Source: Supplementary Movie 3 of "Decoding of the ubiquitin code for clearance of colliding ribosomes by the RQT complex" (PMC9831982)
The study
The authors work on the RQT complex of budding yeast (Slh1, Cue3 and Rqt4), which acts on collided ribosomes. Besides biochemistry, they image the purified proteins, alone and in combination, by high-speed atomic force microscopy (HS-AFM). Slh1, the largest subunit, is an ATP-dependent Ski2-like RNA helicase with two RecA-like helicase cassettes.

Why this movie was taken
It belongs to the single-molecule description of Slh1 and is the counterpart of movies of full-length Slh1. The title card reads Slh1ΔN, a mutant lacking the N-terminal region (residues 3-217). No cells are filmed: protein lies on a mica surface in buffer at room temperature. There is no fluorescent marker; the image is surface topography, and in the orange colour scale brighter presumably means higher. Single panel; the title card gives 10 frames per second, and a clock in seconds is printed (13.1 s in the last frame). The scale is not stated.

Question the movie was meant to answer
What shape does Slh1 without its N-terminal region have on mica, and which parts of it, if any, move or change over time?

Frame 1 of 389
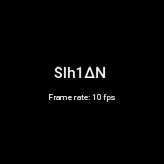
Slh1 is the motor of the RQT complex. Known work shows that when ribosomes collide on a yeast mRNA, the E3 ligase Hel2 builds K63-linked ubiquitin chains on uS10. RQT is then recruited, with Cue3 and Rqt4 helping to read the ubiquitin, and Slh1 uses ATP to pull on the mRNA, probably straining the leading ribosome until its subunits separate. Slh1 carries two helicase cassettes in tandem, each built around a pair of RecA-like domains that, in related Ski2-like enzymes, grip and move along RNA as ATP is bound and hydrolysed. Ahead of them lies an N-terminal region; in the human homologue ASCC3, the corresponding region contacts the Cue3 counterpart ASCC2.

The mutant named here, Slh1ΔN, lacks residues 3–217 but should keep both cassettes. Comparing it with full-length Slh1 tests which features belong to the helicase core and which to the N-terminal region: a flexible part that disappears would probably be that region. At 0.1 s per image, only rearrangements slower than about that can be followed, and attachment to mica may restrain some of them.

This frame is only the title card, so the protein's shape, its state and any movement are not yet known.

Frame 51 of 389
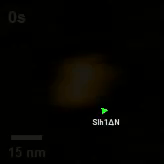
Slh1ΔN now appears as a single compact particle on the mica at 0 s. Without residues 3–217, the helicase core still binds the surface and holds together as one body, and no separate tail or satellite lobe can be made out beside it. The particle is somewhat elongated, about 25–30 nm across by the 15 nm bar. That is broader than expected for a protein of about 200 kDa with two cassettes packed in tandem, so the AFM tip probably widens the outline. Flattening or loose domain packing could add to this.

The middle of the particle seems to stand highest, along a short ridge, which would fit two cassettes lying side by side. That assignment is only a guess, because the picture is still fading in and a low, thin extension could be hidden. With only this one view of the protein, nothing can yet be said about its motion.

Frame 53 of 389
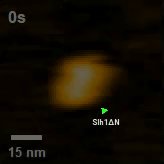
Slh1ΔN has not moved: the clock still reads 0 s, so the growing brightness is the movie fading in, not the protein rising. What the clearer view adds is structure inside the particle. Its ridge has one summit, from which the height falls gently to a lower step about 9 nm away, with no dip or gap between them. Two helicase cassettes packed side by side, each of roughly 90–100 kDa, could give such a profile, and known work does show ribosome-bound Slh1 as two lobes formed by its cassettes (PMC9938168). Here, however, a second lobe is only hinted at, and nothing shows which cassette would be which.

A lower shoulder spreads from one side of the ridge, beside the summit, and tapers outward. Because residues 3–217 are missing, it probably belongs to the remaining core, perhaps a peripheral domain lying flat on the mica, although tip broadening could also produce it. With this faint margin visible, the outline is about 24 by 33 nm. No detached lobe or tail is seen.

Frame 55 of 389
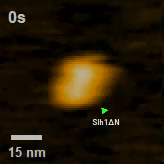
Slh1ΔN is still in its first recorded state: the clock remains at 0 s and the particle keeps the same outline, single-summit ridge and tapering shoulder, so this interval holds no molecular motion, only more of the fade-in.

The clearer picture does help with the concern that a low extension was hidden. The mica around the protein now shows its own faint texture, yet no tail or satellite lobe rises above it. At this instant the core therefore has no obvious separate arm, as might be expected without residues 3–217, although a thin disordered chain or one moving faster than the scan could escape detection.

The shoulder is cut by a sharp, narrow notch where it meets the upper margin of the core. It may be a cleft between domains, but because it runs along the scan lines, it could also be the tip briefly losing contact, or a peripheral domain shifting during the scan. Whether it persists in later scans will help decide.

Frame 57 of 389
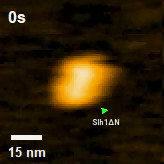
Slh1ΔN has still not moved. The clock remains at 0 s and the ridge, shoulder and outline match the previous view, so this is the same scan with its fade-in now all but finished. The notch beside the shoulder is also still there, but this does not count as persistence, because no new scan has been made.

At nearly full contrast, the end of the ridge next to the shoulder is the summit, and the height declines steadily from it to a slightly lower step at the other end. No saddle separates the two ends. If they are the two helicase cassettes, they are probably packed closely, with one tilted or resting a little higher on the mica. A height difference this small cannot tell which cassette is which. This compact body, with one summit and a lower step, is the starting state against which any later movement of the core can be judged.

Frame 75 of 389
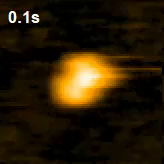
Slh1ΔN gives its first real comparison here, at 0.1 s, and one end of the core stays in place while the other seems to rearrange. The lower end of the ridge, far from the shoulder, keeps its height, position and margin, so that part is probably held firmly on the mica. The summit beside the shoulder now stands higher and sits about 2–3 nm away, displaced toward the shoulder and slightly back along the ridge, making the height difference between the two ends clearer. If they are the two cassettes, one may have tilted or lifted against the other, presumably by thermal motion, since no ATP is mentioned.

The shoulder has narrowed to a pointed extension, and the notch beside it has gone, so that was no fixed cleft. A mobile peripheral domain could explain both, but thin streaks leaving this side along the scan lines suggest the tip was tracking the surface poorly there. They should not be read as a tail, and part of the apparent rise could share this cause. Later scans must show whether the change lasts.

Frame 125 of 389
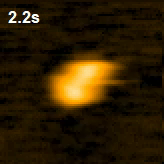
Slh1ΔN resolves into two lobes from 0.2 s and keeps them through 2.2 s, with one lobe staying put while its partner wavers. The lobe far from the shoulder keeps its place within about 1 nm, supporting the idea that it is firmly held on the mica. The other lobe is the higher of the two in most scans and rises well above its partner at 0.8 and 0.9 s. It drops below it only in scans such as 0.7 and 1.0 s, where the image of that lobe is thin or streaked. The extreme height at 0.1 s was therefore passing, but being somewhat the taller lobe is its usual state here, until the two read nearly level at 2.2 s.

The mobile summit also swings, turning some 25° away from the shoulder around its partner by 0.5 s and back by 0.8 s. From 1.1 to 2.1 s the form is steadier, with a visible waist and a nearly constant direction. Because residues 3–217 are absent, any real flexibility here must lie within the remaining protein. A less tightly held cassette or peripheral domain rocking thermally is my best guess; no ATP-driven cycle can be inferred. The abrupt upper edge at 2.2 s could be movement during the scan or poor tip tracking, as the nearby streak suggests.

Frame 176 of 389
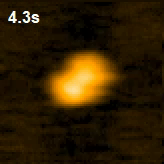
Slh1ΔN keeps one lobe anchored while the other moves between a tall, compact form and a lower, spread one. The anchored lobe holds its place throughout. The mobile lobe is smeared from 2.3 to 2.6 s, stands higher than its partner at 2.9–3.1 s, stretches into a forked tip at 3.2 s, then lies lower and broader from 3.6 s. By 4.3 s the highest point on that side sits about a third closer to the anchored lobe than at 2.2 s, with a low dome beyond it. The outer outline has not drawn in, so the core has not closed up: height has been redistributed within much the same footprint, as if the outer part lay down while the part next to the interface stayed up.

At 2.5 s the streaks leave both sides of the mobile lobe, while the anchored lobe in the same scan stays fairly smooth. Local motion faster than the scan now seems likelier than poor tracking alone, though tip effects may still contribute. Flexibility therefore appears to persist without residues 3–217, perhaps as one cassette tilting and its domains loosening thermally. The low bumps at 3.9 s could be such domains, but one scan cannot establish that.

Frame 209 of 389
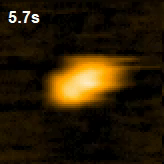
Slh1ΔN leaves the flattened form, confirming that it was transient, and its mobile lobe regains a distinct summit farther out and then stands tall. Between 4.4 and 4.7 s the two summits go from about 7 to 11 nm apart, while the anchored lobe keeps its place. By 5.0 and 5.1 s the mobile lobe is clearly the higher one. It sinks back to about level with its partner by 5.3–5.6 s, then rises again at 5.7 s, so this is two short rises, not one sustained state. From 4.7 to 5.7 s its summit also swings some 15° toward the shoulder and draws nearer again, as if a flexible linker joined the two. Throughout this interval the line between the summits lies about 15° closer to the shoulder than it did in the first three seconds, so the resting orientation may have shifted. If the lobes are the two cassettes, thermal rocking about their interface would suffice.

The outer edge of the mobile lobe blurs into streaks at 4.7, 5.4 and 5.7 s but is smooth at 4.5 s, so a peripheral domain may be loosening intermittently. At 5.7 s the streaks mostly trail to one side, which also fits the tip losing contact behind a tall lobe. No distinct, repeatable arm has appeared, so the flexibility still looks like a property of the remaining core.

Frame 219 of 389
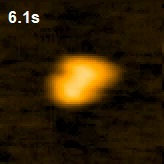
Slh1ΔN's mobile lobe drops out of its tall state within about 0.1 s, then settles level with its partner. At 5.8 s its height steps abruptly partway through the scan and streaks leave its outer edge, so it may have moved while being imaged, although poor tip tracking could add to this. At 5.9 s the anchored lobe is the higher one and itself looks taller than at 5.7 s. That lobe is therefore fixed mainly in position and may also tilt or rise a little, unless scan-to-scan height offsets explain it.

From 6.0 s the streaks vanish and the tapering shoulder has a smooth edge again, suggesting the peripheral part has quietened for now. The two summits are nearly equal, and by 6.1 s the mobile one has turned roughly 20° around the anchored lobe, with a waist showing between them. Two cassettes rocking thermally at a flexible interface would fit, and the drop and recovery show that the core still moves without residues 3–217.

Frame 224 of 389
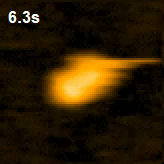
Slh1ΔN's mobile lobe swings back, and its peripheral part loses the quiet outline it had held since 6.0 s. At 6.2 s the two summits keep their direction, but the tapering shoulder gives way to a blunt, streaked edge. By 6.3 s the mobile lobe has no separate summit and has stretched into a lower ridge leaning toward the shoulder, undoing about 20° of turn within roughly 0.1 s. The anchored lobe again stays put, so rocking about a fixed base remains the best reading. The turned, waisted form of 6.1–6.2 s was a brief return to an orientation the core had held for about a second between 1.1 and 2.1 s.

The thin line reaching the edge of the field follows the scan direction and is far too long for a domain, so it is not an arm. Streaking also runs along most of the trailing flank at 6.2 s, favouring poor tip tracking. Yet at 6.1 s a similarly tall particle was traced cleanly, so height alone cannot explain it; a domain loosening or being nudged by the tip probably contributes.

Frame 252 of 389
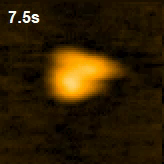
Slh1ΔN returns to its waisted two-lobed form, then takes a three-cornered shape while the whole particle starts to shift. The anchored lobe stays tall while its partner is low at 6.5 s, nearly level with it at 6.7–6.9 s and low again at 7.1 s. The waist is clear by 6.9 s, so the form seen at 6.1 s is one the core revisits, as expected if two cassettes rock thermally about a flexible interface.

By 7.5 s the mobile lobe is lower and tapers to a point, while a low bulge appears on its other flank, beside the anchored lobe. Its smooth edge argues against a streak, so a peripheral domain may have swung out or the lobe may have spread. However, from 7.4 s the lower margin of the particle begins to move, and by 7.5 s the anchored lobe and the upper and lower margins have all moved about 4 nm the same way, across the scan lines, with no sideways shift. This is displacement of the whole molecule, by sliding or, more likely, movement of the stage. An image recorded during such a shift can be distorted, so the three-cornered shape is weaker evidence for a conformational change than its smooth outline suggests.

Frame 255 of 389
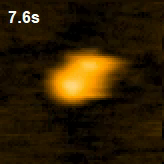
Slh1ΔN loses its three-cornered shape in a single scan, so that form lasted no more than about 0.2 s. The low, smooth bulge beside the anchored lobe is gone by 7.6 s, leaving a concave flank there. Meanwhile the mobile summit rises slightly and moves about a quarter farther from its partner, turning roughly 15° around it. This fits one cassette rocking thermally about a flexible interface, and the lost bulge was probably a peripheral domain or spread part of the mobile lobe that folded back. But the particle is still being displaced: the anchored lobe, the taller one, moves about 2 nm back across the scan lines along with its lower margin, so stretching of the image during the scan could account for part of the extra spacing.

On the opposite flank, below the shoulder, low material now fills what had been a notch. The same domain could have swung across, or another part of the core could have loosened. However, this edge is ragged and cut off along the scan lines, on the side where trailing streaks appeared before, so poor tip tracking may account for some of it.

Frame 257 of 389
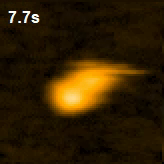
Slh1ΔN is displaced as a whole by its largest step, while its core stays intact. By 7.7 s both lobes have shifted the same way, the anchored one by 5–6 nm, about half the spacing between the summits. The direction is opposite to the displacement at 7.5 s and carries the particle past its earlier place. This swing to one side and then the other, almost exactly across the scan lines and without deformation of the body, is easier to explain by the stage or scanner than by the protein sliding on mica, though sliding cannot be excluded. The anchored lobe can be used here only as a reference within the molecule.

Measured from that lobe, the mobile summit keeps its distance but sinks and turns back about 10° toward the shoulder, undoing much of the previous swing. This again fits thermal rocking about a flexible interface. The low material below the shoulder has vanished, leaving a smooth flank, so it was a passing extension or a tracking error. The thin spike from the shoulder follows the scan direction and is probably a streak, not an arm.

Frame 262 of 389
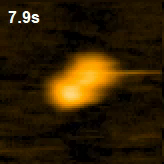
Slh1ΔN's mobile lobe rises into the waisted two-lobed form at 7.8 s, then sinks and spreads by 7.9 s, so here this form lasts only about a scan. At 7.8 s its summit is compact and about as high as its partner. It has turned roughly 10° around the anchored lobe, at about the same distance. One scan later it is a low ridge running back toward the anchored lobe, with a smooth, broad dome beyond it that recalls the form at 4.3 s. A cassette tipping over and laying a peripheral domain onto the mica would fit, probably by thermal motion. Some of the apparent extension may be spurious, because the flat upper edge at 7.8 s follows the scan lines and may have cut the lobe short.

The anchored lobe stays tall and keeps its shape. Having held its displaced position at 7.8 s, it moves about 2 nm back across the scan lines by 7.9 s, along with its lower margin, so the particle is returning toward where it lay before 7.4 s. A return like this again points to the stage or to reversible sliding, not to steady drift. The long thin line is a scan streak, not an arm.

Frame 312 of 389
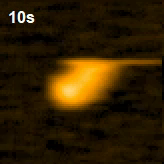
Slh1ΔN's mobile lobe goes through repeated rises and falls, now around an anchored lobe that is back in its earlier place by 8.0 s and stays within about 1–2 nm. The mobile lobe is a low, streaked ridge at 8.2 s and splays into two blunt corners at 8.6 s, resembling the earlier forked tip. One scan later, at 8.7 s, it stands far above its partner, and it is still clearly the taller at 8.8 s. It then settles into a compact dome near the height of its partner, with a clear waist, in every scan from 8.9 to 9.2 s. The waisted form can therefore last several scans.

By 9.6 s the mobile lobe is again the taller one, its summit about a tenth closer to its partner. It is a low ridge at 9.7 s and once more at 10 s. Repeated passage between spread and compact forms, sometimes within 0.1 s, fits a cassette whose domains loosen and repack thermally while it tilts at a flexible interface. The flat upper edge at 10 s follows the scan lines and starts with a long streak, so the lobe may have moved mid-scan or the tip tracked it poorly; its true extent there is uncertain.

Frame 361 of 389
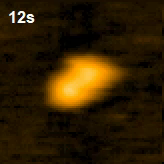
Slh1ΔN spends most of these two seconds near one preferred shape, two packed lobes with a tapering shoulder, and leaves it only briefly. The mobile lobe is back up by 10.1 s, a single scan after the low ridge at 10 s, and clearly the taller. It is close to level from 10.3 to 10.7 s, stands tall at 10.9 s and again, with streaks, at 11.5 s, then drops to a low ridge at 11.7 s. By 11.8 s two lobes are visible again, with the mobile one slightly lower through 12 s. Its direction returns each time to within about 10°, and the anchored lobe hardly moves. Thermal rocking within a shallow energy well would fit, with the interface between cassettes pulling them back.

The shoulder returns on the same flank, smooth-edged at 11.3 and 12 s, so it is probably a real peripheral part of the remaining core. The ridges at 10 and 11.7 s share a flat upper edge and a long streak, so they are poor evidence for a distinct conformation. The tip may have missed or pushed the mobile lobe, although a lobe already loosened would be easier to displace.

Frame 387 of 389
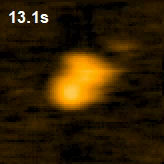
Slh1ΔN stays in its two-lobed form for about a second, and then its mobile lobe settles lower while the anchored lobe holds within about 1 nm. The mobile lobe is slightly the taller from 12.2 to 12.6 s, then broadens and drops to level or a little below its partner by 12.7–13.0 s. At 13.1 s it is clearly lower, with a diffuse summit. Gradual loosening or tilting of one cassette would fit, although the last scan has a height step and a streak at the shoulder, so poor tracking may exaggerate the drop. Both lobes also read lower than in the first seconds, which could be slow flattening on mica, tip wear or display scaling.

A faint, separate patch appears at 13.1 s about 24 nm from the mobile summit, with a gap of some 6 nm from the edge of the particle. It could be a tethered domain, but it shows in one scan and has no visible link, so loose material or noise is likelier. Overall, the core without residues 3–217 keeps a compact bilobed body that flexes mainly on one side, with no persistent mobile arm.

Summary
On collided ribosomes, the RQT helicase Slh1 is thought to use ATP to pull mRNA and strain the leading ribosome until it splits. Here, purified Slh1ΔN, which should keep both helicase cassettes, lies alone on mica, with no RNA, ribosome or ATP mentioned. It remains one compact particle from 0 to 13.1 s. The first scan shows one summit with a lower step; from 0.2 s two summits are usually resolved, mostly 9–12 nm apart and probably the cassettes, beside a tapering shoulder. One lobe stays comparatively steady while its partner rises, sinks, spreads and swings by roughly 10–20°. The mobile lobe is usually the taller in the first two seconds, stands highest at 0.8–0.9, 5.0 and 8.7 s, flattens at 3.6–4.3 s and falls to a low ridge at 6.3, 10 and 11.7 s. The line between the lobes turns about 10° toward the shoulder between the first three seconds and the later ones. A three-cornered form at 7.5 s is gone by 7.6 s. The whole particle moves about 4 nm one way by 7.5 s, about 4 nm past its starting place the other way by 7.7 s, and is back by 8.0 s, always across the scan lines, so the stage is a likelier cause than the protein. The core mostly returns to its two-lobed form, consistent with thermal rocking rather than an ATP-driven cycle.

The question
Slh1ΔN is a compact, bilobed body with a shoulder and no persistent separate arm, as the scans at 1.7, 6.1 and 9.1 s show best. Its height distribution and outline change mainly on the shoulder side, as comparing 8.6, 8.7 and 8.9 s shows, while the other lobe keeps its form. The companion movies of full-length Slh1 (two particle classes) supply the missing comparison: there a low appendage labelled as the N-terminal region changes position beside the core and is separable in roughly four of ten scans, against about one in nine here, mostly streaks. Height scales differ between movies, so these fractions are approximate, but loss of the arm with residues 3–217 is well supported for these molecules. The shape question is therefore answered clearly, the motion question only partly: streaks from poor tip tracking coincide with many apparent changes, and neither lobe is identified. A faint separate patch at 13.1 s is too brief to count as a tethered domain, and similar loose flecks appear around full-length protein.

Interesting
1. One lobe varies in height a little over twice as much as the other. One full-length movie shows a similar two-lobed core in which one lobe also varies about three times as much, so the asymmetry does not need the N-terminal region to be missing. In both, however, the variable lobe lies on the same side relative to the scan, so tip effects remain possible. On the ribosome, contacts between Slh1's cassettes are few and are stabilised by Cue3 and Rqt4 (PMC9938168); bare Slh1 lacks those clamps, which may let one cassette rock. I am fairly sure of the asymmetry but unsure of its cause. Tagging one cassette, rotating the scan, adding Cue3 and Rqt4, and varying tip force would help.

2. The core repeatedly regains a waisted two-lobed form (1.1–2.1, 6.1, 6.9, 7.8 and 8.9–9.2 s). The cassette interface may create a shallow preferred state. My confidence is moderate, because the mobile lobe's height in one scan predicts the next only weakly, so much of the change is either faster than 0.1 s or tracking noise. Faster scanning, dwell-time analysis across molecules, interface mutations, and added RNA with ATP or non-hydrolysable analogues could show whether substrates bias it.

3. The shoulder is sometimes smooth (6.1, 11.3 and 12 s) and sometimes blurred, so a peripheral domain may detach briefly. My confidence is low, because tip tracking fails there. Simulated AFM images from a structural model, domain deletions and scans in a rotated direction would test this.

